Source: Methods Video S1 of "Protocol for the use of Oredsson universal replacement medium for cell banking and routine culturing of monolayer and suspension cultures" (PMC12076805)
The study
The authors give protocols for thawing, routine culturing and freezing cells with Oredsson universal replacement (OUR) medium, an open-formula medium free of animal-derived products and used without fetal bovine serum. They try it on two adherent lines (VERO, A549) and, in a modified form, on suspension cells (THP-1, Jurkat, T cells).

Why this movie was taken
Cells are usually checked only in still views, so the authors filmed them for several days to see their behaviour between checks. It shows VERO cells (green monkey kidney, adherent, no treatment) in OUR medium containing human serum albumin (HSA) purified from human serum; a companion movie uses recombinant HSA. Single-panel, label-free phase contrast, M3 holographic microscope, 10X objective. One image every 10 min for 68 h, as stated; the file has 402 frames, about 67 h at that interval. No clock or scale bar is visible in the first and last frames; time since seeding is not stated.

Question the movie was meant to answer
How do VERO cells behave over several days in this medium, in shape, movement, contacts, division and survival?

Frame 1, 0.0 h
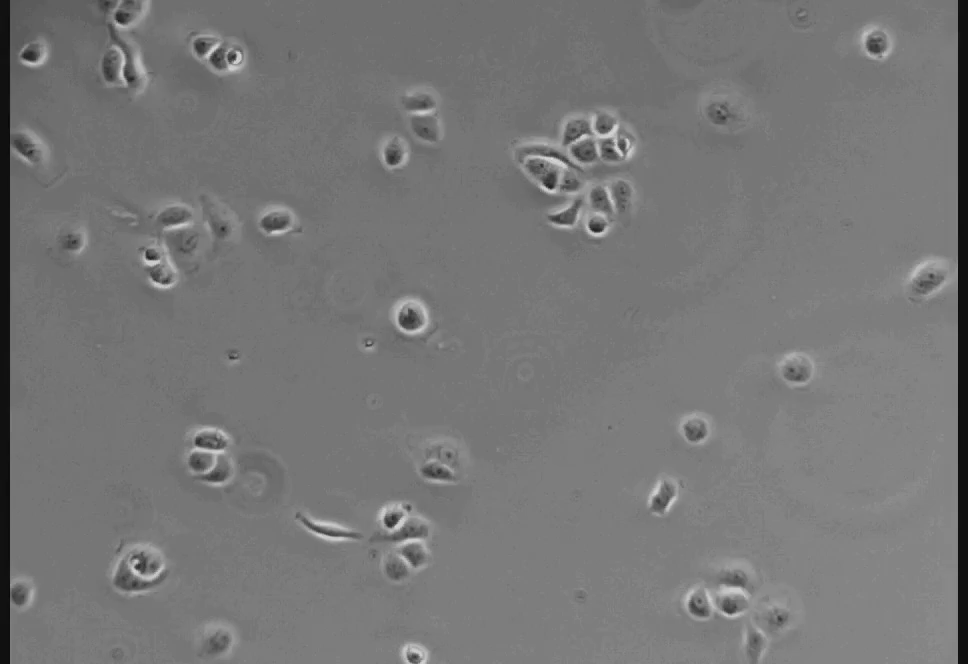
VERO cells are epithelial cells from monkey kidney that must attach and spread to proliferate. Integrins grip proteins adsorbed to the plastic, actin pushes out lamellipodia, and cadherin contacts hold neighbours together in islands that normally grow into a monolayer. To divide, each cell partly releases its grip, rounds up, splits and respreads. Serum usually supplies attachment proteins, growth factors and lipid carriers. Here a defined medium must replace those functions, with purified human albumin probably carrying fatty acids and buffering reactive or toxic molecules. The movie tests whether the cells can sustain adhesion, movement, division and survival this way for nearly three days.

The culture starts sparse, with roughly fifty cells as singles, pairs and small islands, so most have free surface to spread on. Adhesion is under way but uneven: a few cells are thin and flat, with nuclei and nucleoli visible, while many remain compact and thick, with the bright phase halo of a tall cell. One isolated cell is stretched into a spindle, suggesting a migratory shape. The largest island, about a dozen cells, is already tightly packed. Some round cells could be poorly attached, entering mitosis or dying; one still frame cannot separate these. Small dark fragments suggest limited earlier death.

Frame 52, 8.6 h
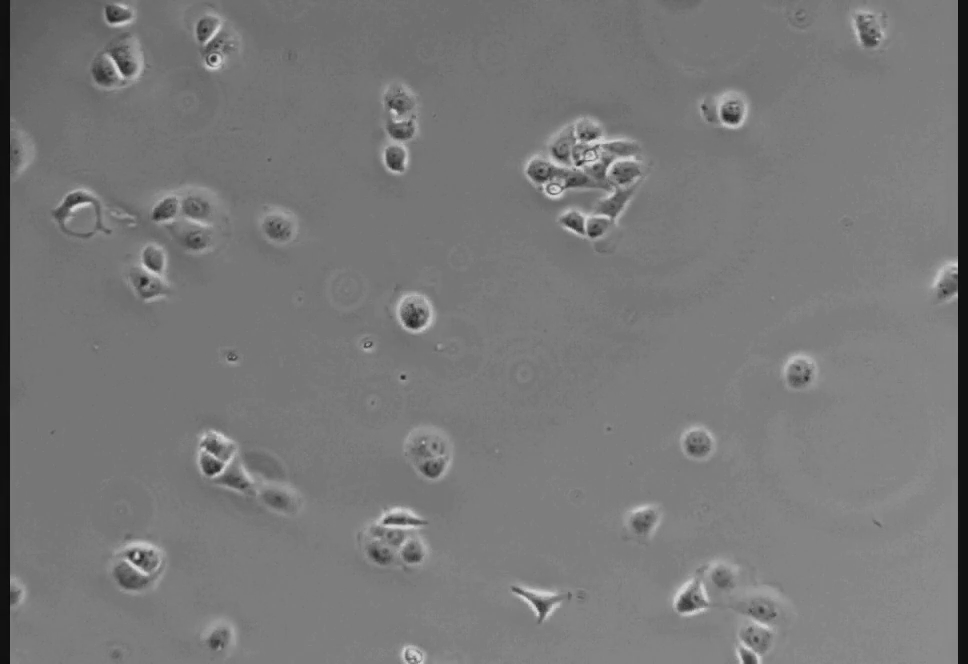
The cells are spending these hours crawling and reorganising rather than filling the surface, so the medium supports adhesion strong enough for traction. The spindle cell has crawled to a neighbouring trio and flattened beside it, while another cell has left a loose group and travelled several cell lengths, ending with three pointed arms. Contacts are therefore dynamic: neighbours can join or separate, probably as Rac-driven protrusion and actomyosin pulling compete with cadherin adhesion. The large island has loosened, with stretched cells and a thin lamella at its free edge.

Spreading is reversible. One isolated flat cell has become compact, while another has recently drawn into a thin arc around an open space, perhaps after part of its lamella retracted.

The isolated round cell between the islands stays compact for over eight hours without splitting, which argues against normal mitosis and favours weak spreading. Refractile bodies in the large island could be vacuoles or dying cells. No division is clear, and the population remains sparse, although brief mitoses could have been missed.

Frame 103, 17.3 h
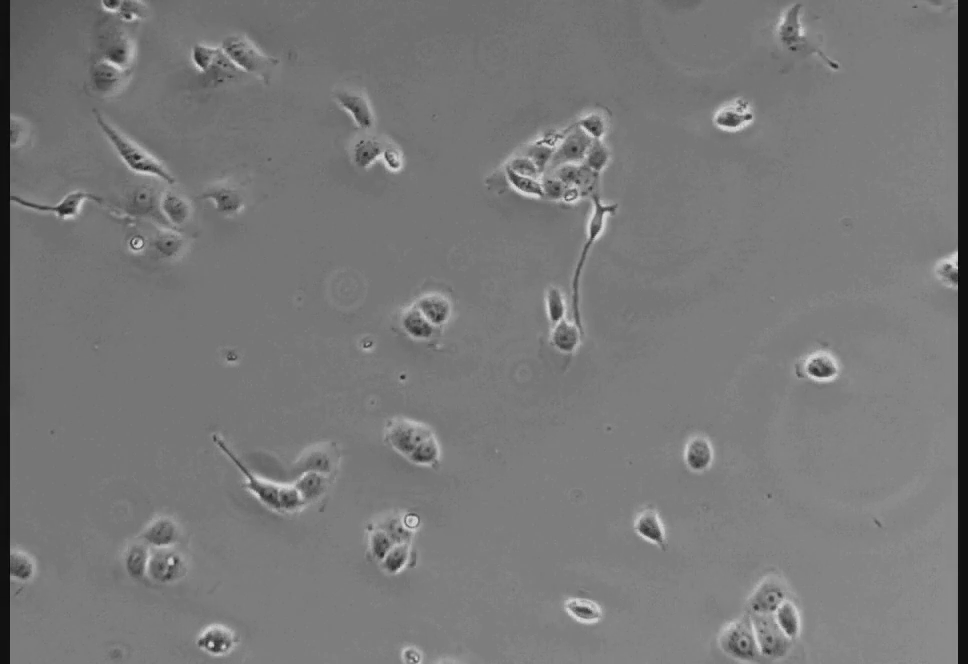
The cells now do two things at once: they pull their islands apart and they start to divide. The isolated round cell spreads and elongates, rounds into a tight sphere at 14.1 to 14.4 h, cleaves in two by 14.6 h, and both daughters respread side by side within the next hour. This is the first clear division. It supports the earlier reading that its long round phase was weak spreading, and shows that the medium allows a complete mitosis and re-adhesion. A pair elsewhere has become a trio, possibly another division.

Some cells are lost meanwhile. In the trio near the upper centre, one cell shrivels to a small refractile grain by 12.4 h and does not recover; a crawling neighbour touches it by 16.3 h. A small oval cell by the left group shrinks abruptly to a refractile sphere between 15.6 and 15.9 h. Both look like deaths, though no marker reports it.

At the large island, two cells crawl away while the cell between them and the island is drawn into a tail several cell lengths long, its tip probably anchored by cadherins or integrins. The former arc-shaped cell survives as a small body with long processes. The three-armed migrant briefly bridges to a neighbouring group, then shortens and separates, so contact does not ensure cohesion.

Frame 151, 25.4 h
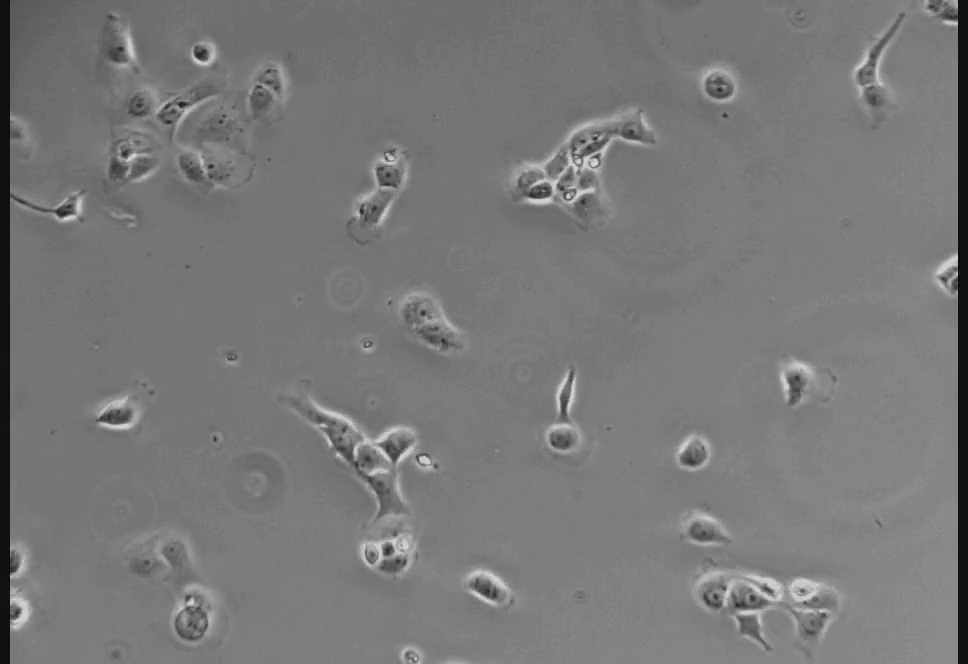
The culture enters a burst of division. A cell of the upper-left pair rounds at 21.9 h and is two cells by 22.2 h; a branched cell near the upper right draws in to a sphere at 22.7 h and is two by 23.1 h; one in the lower-right island is two by 22.9 h; another in the left group splits at about 24.1 h, beside dark fragments probably left by the cell that shrank there earlier. A second cell of the lower-right island is dividing as the interval ends. Each releases its grip, splits and respreads within about an hour or two, so mitosis works both in islands and in isolated cells.

Traction meanwhile breaks some contacts and builds others. The pair drags away from the large island until, by 20.0 to 21.4 h, the tailed cell's tip is free. Its tail then shortens over about three hours and the cell flattens against the island; the slow recoil suggests the tail also gripped the substrate.

Elsewhere, a group extends a process to a neighbouring pair and joins it by 20.0 h. A refractile body appears in that pair at about 22 h and lies outside it by 24.1 h, probably a dying cell expelled while its partner survives and merges into a chain, which now reaches a second island. Cells also crawl in from outside the field, so higher local numbers need not mean proliferation.

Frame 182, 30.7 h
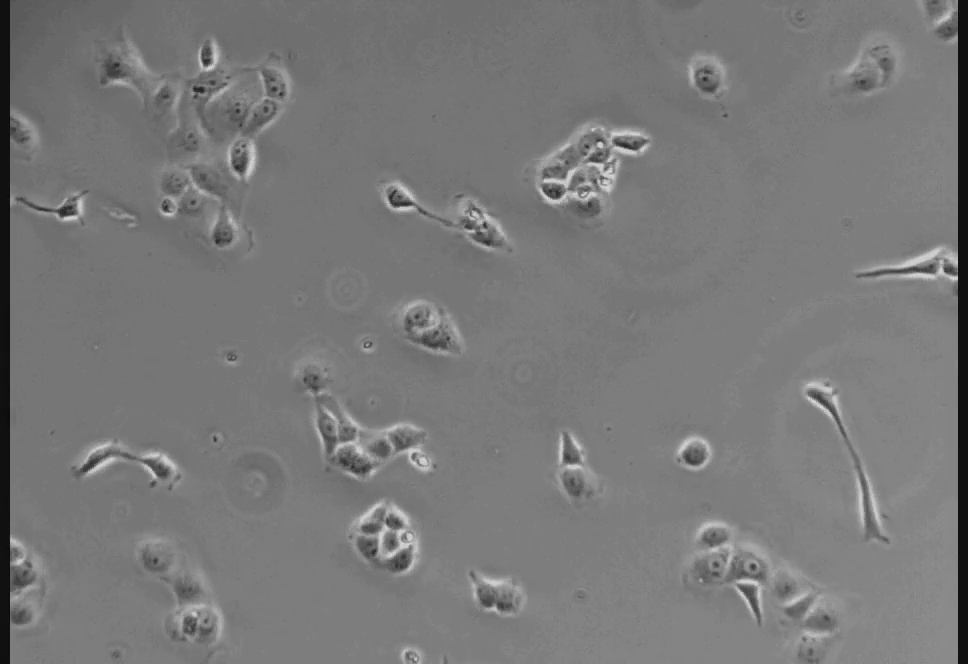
The burst of division continues: at least six cells split within these five hours, so this medium supports repeated mitosis. In the central chain, the partner that outlived the expelled body divides at 25.9 h and a second chain cell at 27.0 h. The cell near the left edge is a sphere at 27.1 to 27.5 h and two linked daughters by about 30 h. The cell at the right is a sphere at 27.5 h and two-lobed by 27.8 h, then stretches into two bodies joined by a very long strand that recoils and extends again. A stretched cell below rounds at 27.6 h and is two adjoining bodies by 28.0 h. One of the upper-central pair that carries the refractile body is two bright spheres by 28.1 h.

Some daughters stay tied by a strand. In fibroblasts, daughter traction was proposed to help break the bridge, but in HeLa cells high tension delays abscission, which ESCRT-III carries out [PMC9730121]. Here the strands could be bridges or overlapping tails, so abscission is unconfirmed.

Cohesion remains limited: the chain's link to the island below thins and breaks between 28.1 and 29.0 h, and that island draws into a tight cluster. The compact cell at centre right neither spreads nor divides, so progress is uneven.

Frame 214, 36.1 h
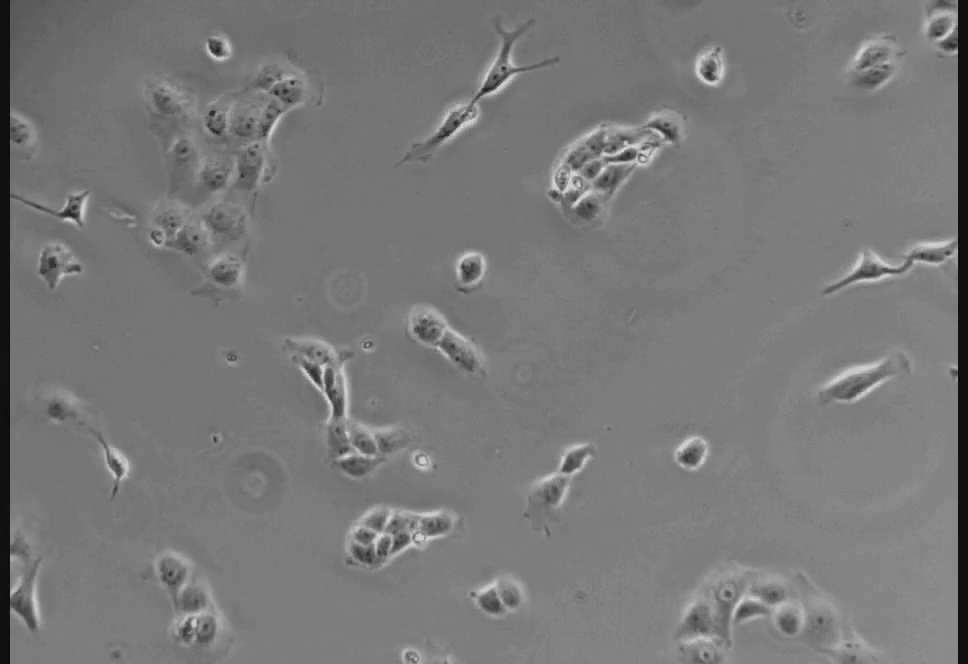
The daughters' separation turns out to be reversible. The far-right pair recoils between 31.5 and 32.6 h, bringing its distant cell bodies together, so the strand was probably a tensioned link whose outer grips failed. Two bodies stay distinguishable from 32.6 to 35 h, so the single elongated outline at 36.1 h is best read as overlapping daughters. The left-hand daughters draw apart by 31.5 h, then touch again through thin processes.

Contacts also change partners. The tailed cell near the centre leaves its group, then rejoins one member by 33.4 h and they stretch into linked, branched spindles, while the third cell is left alone and draws in. Meanwhile, the upper-left and lower-right islands spread thinner and flatter, favouring cohesion there.

Cells still divide, but less often. One in the upper-left island brightens, contracts and splits at 34.3 h, and one at the head of the central chain rounds at 34.1 h and is two bright bodies by 34.6 h. The compact cell at centre right still persists without spreading.

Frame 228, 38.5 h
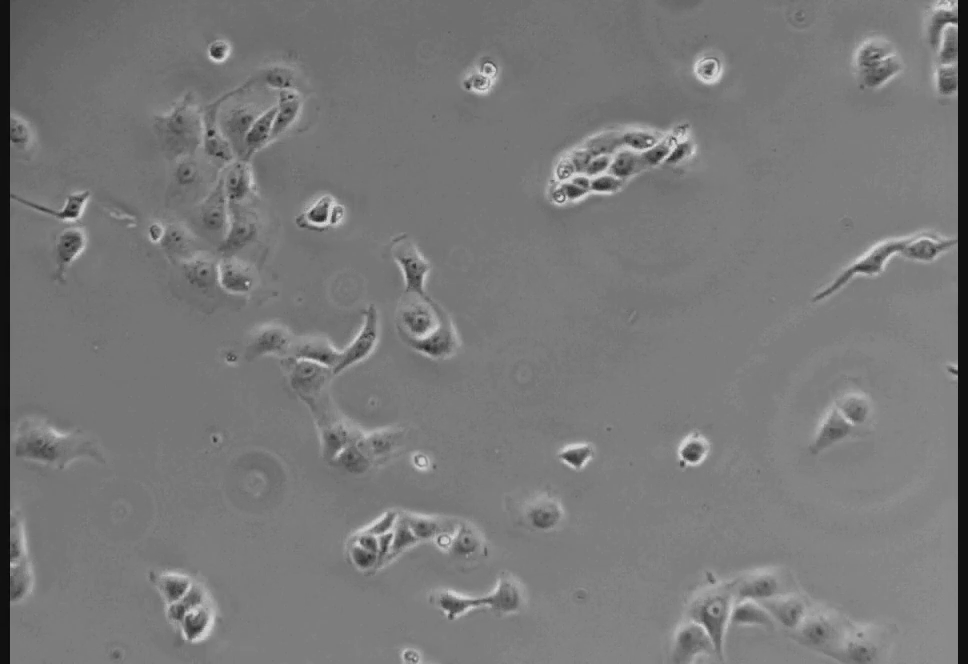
Contractile pulling keeps reshuffling partners, and one cell divides at the edge of the field. The linked spindles separate by 37.0 h: one end recoils into a compact cell, and the link thins and gives way. That cell then crawls toward the large island without respreading. Its refractile inclusion is probably the shrunken body this group has carried since about 16 h, so it need not signal stress.

Its former partner withdraws toward the field edge, still trailing a process at 37.8 h. At 38.0 h a tight sphere lies near that place, and by 38.3 h it is two bright spheres, the rounding and cleavage of mitosis. It may be that partner, though its body was out of view just beforehand. In the lower-left island another cell rounds by 38.5 h.

The compact cell left alone earlier joins the central pair by 37.3 h, then stretches away while still attached. Another pair nearby separates. The far-right body shortens and resolves into two adjoining cells, confirming overlapping daughters. The left-hand daughters recoil into one broad, flat mass, where overlap and fusion cannot be distinguished. The compact cell at centre right remains unspread.

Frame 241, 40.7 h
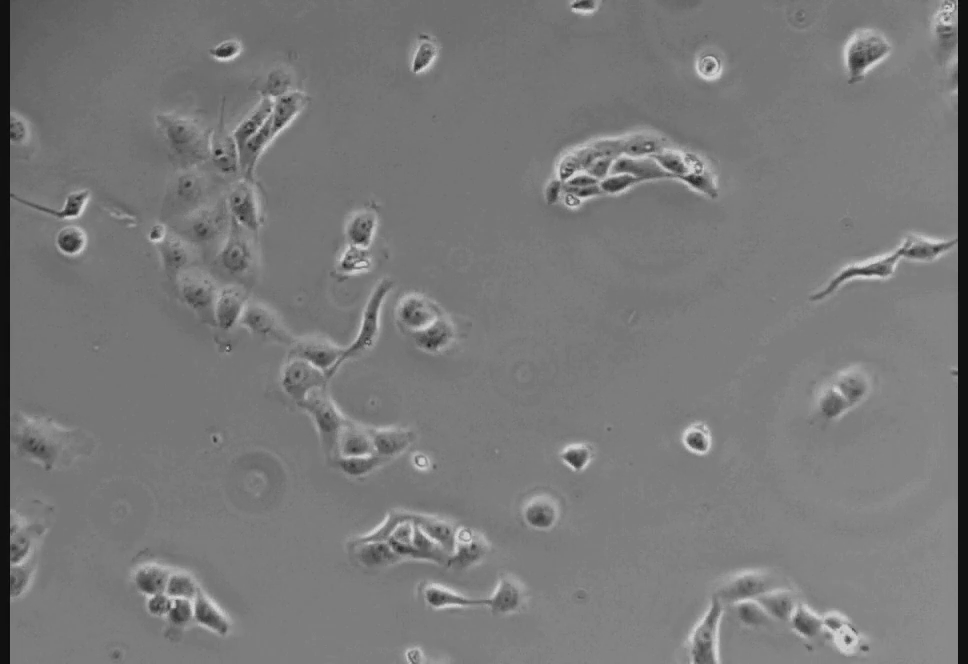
Daughter separation and contact rearrangement now occur side by side. The newborn pair at the upper centre stretches apart by 39.2 h and crawls away on a thinning strand, which parts between 40.0 and 40.4 h, about two hours after cleavage. The daughters' pull may have helped, but tension and abscission cannot be separated here. In the lower-left island, the cell that had rounded splits by 39.0 h and its daughters take angular shapes between their neighbours by 39.3 h.

The cell tethered to the central pair releases its tail between 39.7 and 40.0 h, shortens within about 20 minutes, and meets the crawling cell that carries the refractile body by 40.4 h, so that carrier remains motile and able to make contact.

The large island and central chain become continuous as cells between them close the gap. By contrast, the lower-right island loses its flat spread and narrows, probably through contraction. One of its end cells gives two bright bodies at 40.2 h that darken and flatten within minutes, a probable division. Its neighbour is a bright sphere at 40.7 h, which could be entering mitosis or dying.

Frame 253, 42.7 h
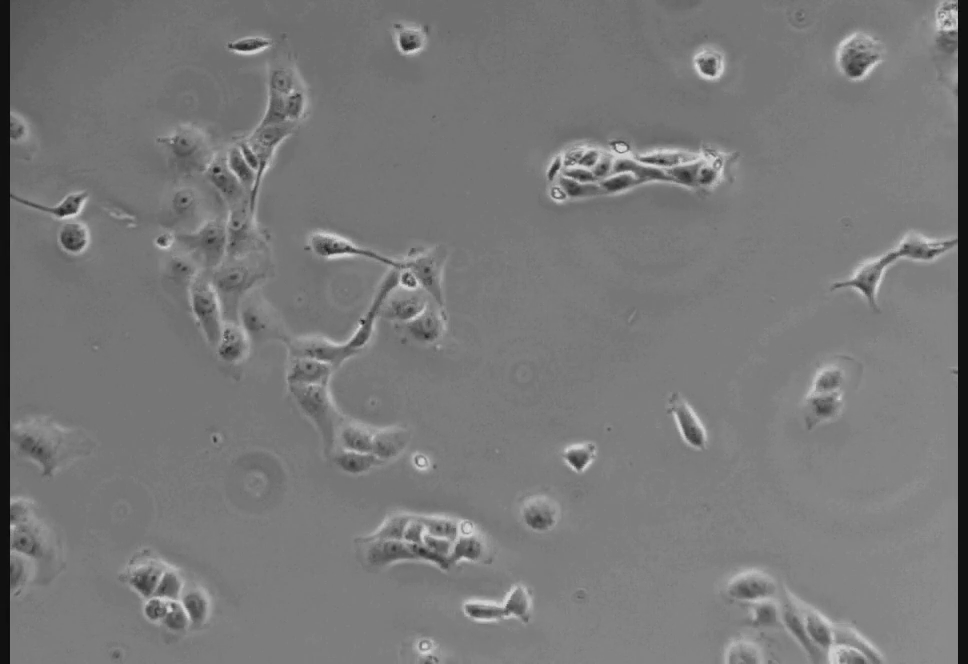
Crawling cells are now linking separate groups, using protrusion to make contacts and contraction to tighten them. The cell carrying the refractile body touches the tip of the chain's long cell by 41.4 h, fans out a lamella by 41.7 h and reaches the neighbouring compact pair by 42.7 h, as that pair flattens. Its partner crawls the other way on a thinning strand that still holds. As the carrier spreads, the refractile body separates from its flattened cytoplasm, which fits an attached dead cell or debris, not a vacuole.

In the large island, a thick, bright-edged cell at 41.0 to 41.4 h gives way to two narrow neighbours by 41.7 h, a probable division. In the lower-right island, the bright end cell becomes two-lobed at about 41.0 h, stays bright for an hour, then gives way to flat cells by 42.9 h. Respreading favours mitosis over death there, although the focus is poor.

A compact cell at centre right elongates into a short spindle, but nearby compact cells do not. The lower pair recoils after 42.4 h. A refractile body appears on the upper-right island's edge by 42.1 h, possibly an extruded cell.

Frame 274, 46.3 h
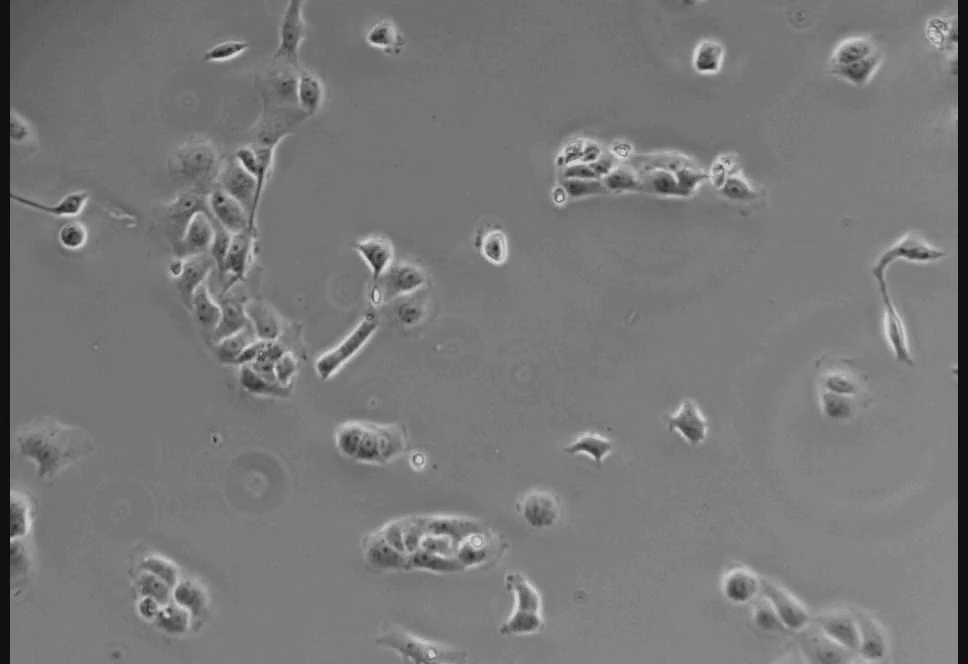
Tension in the newly linked network now exceeds the hold of its contacts, and the network comes apart. The central chain's lower group contracts by 44.4 h, trails one thin strand at 45.1 h and is free by 45.8 h, a compact group holding several nuclei. Over the same 45.1 to 45.8 h, the long cell separates at its lower end and the chain's middle cells draw into the large island's tip, piling up thick and bright-edged. This probably reflects actomyosin recoil once substrate grips or cadherin contacts fail.

The cell that spread at 41.7 h stays stretched until about 45.5 h, pulls outward, then lies compact and alone by 46.3 h. The refractile body stays on the remaining tether, supporting an attached dead cell or debris rather than a vacuole.

At centre right, two compact cells extend pointed processes while the round one stays unspread, so weak spreading is partly reversible. The upper-right pair, the daughters of the division there at about 23 h, still overlaps in one mass and shows no new division. The lower-right island's newly spherical end cell may be entering mitosis or losing adhesion.

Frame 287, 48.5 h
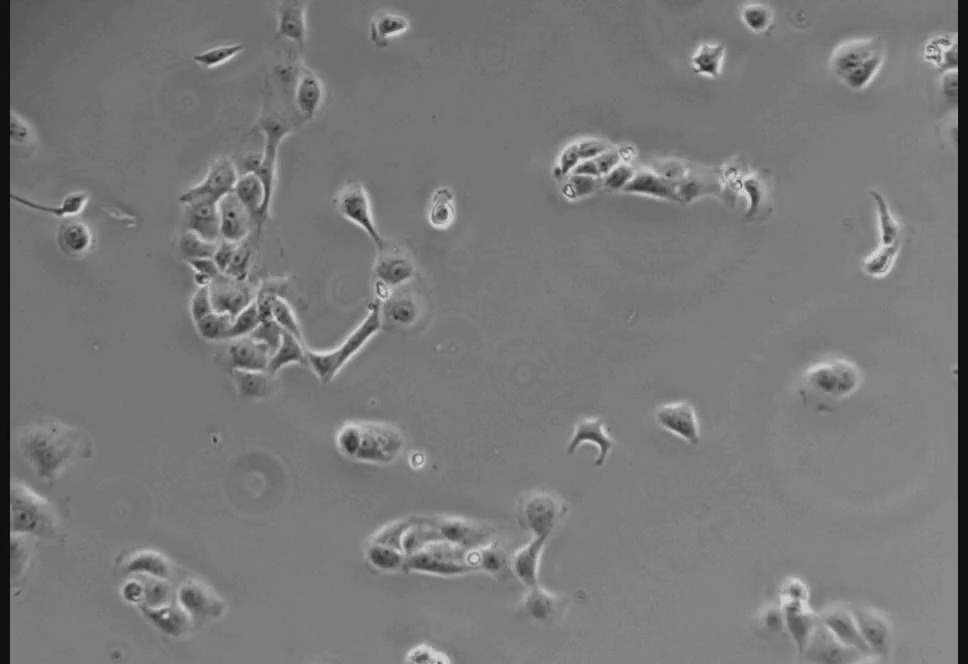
The network relinks as quickly as it came apart, so the cells keep both their motility and their ability to form contacts. A protrusion from the large island reaches the free end of the long cell by 46.6 h, and the link broadens over the next two hours. At the other end, the cell above the central pair pushes out a lamella, crawls away and trails a thin tail still held by the pair. The lone compact cell also keeps moving without respreading.

The lower pair stretches, touches the neighbouring island by 47.5 h, then bridges to the round cell, which now has a flatter margin: weak spreading can improve late.

The far-right pair stays stretched until 47.8 h, then recoils into two adjoining bodies, probably as its end grips fail.

In the lower-right island, the spherical end cell goes through what looks like mitosis. It tightens into a bright sphere at 47.3 h, lengthens into two lobes by 47.7 h, then turns bubbly at 48.0 to 48.3 h. Blebs occur in cytokinesis as well as in apoptosis [PMC6391022], and the ordered sphere-to-two-lobe sequence favours division with blebbing over death.

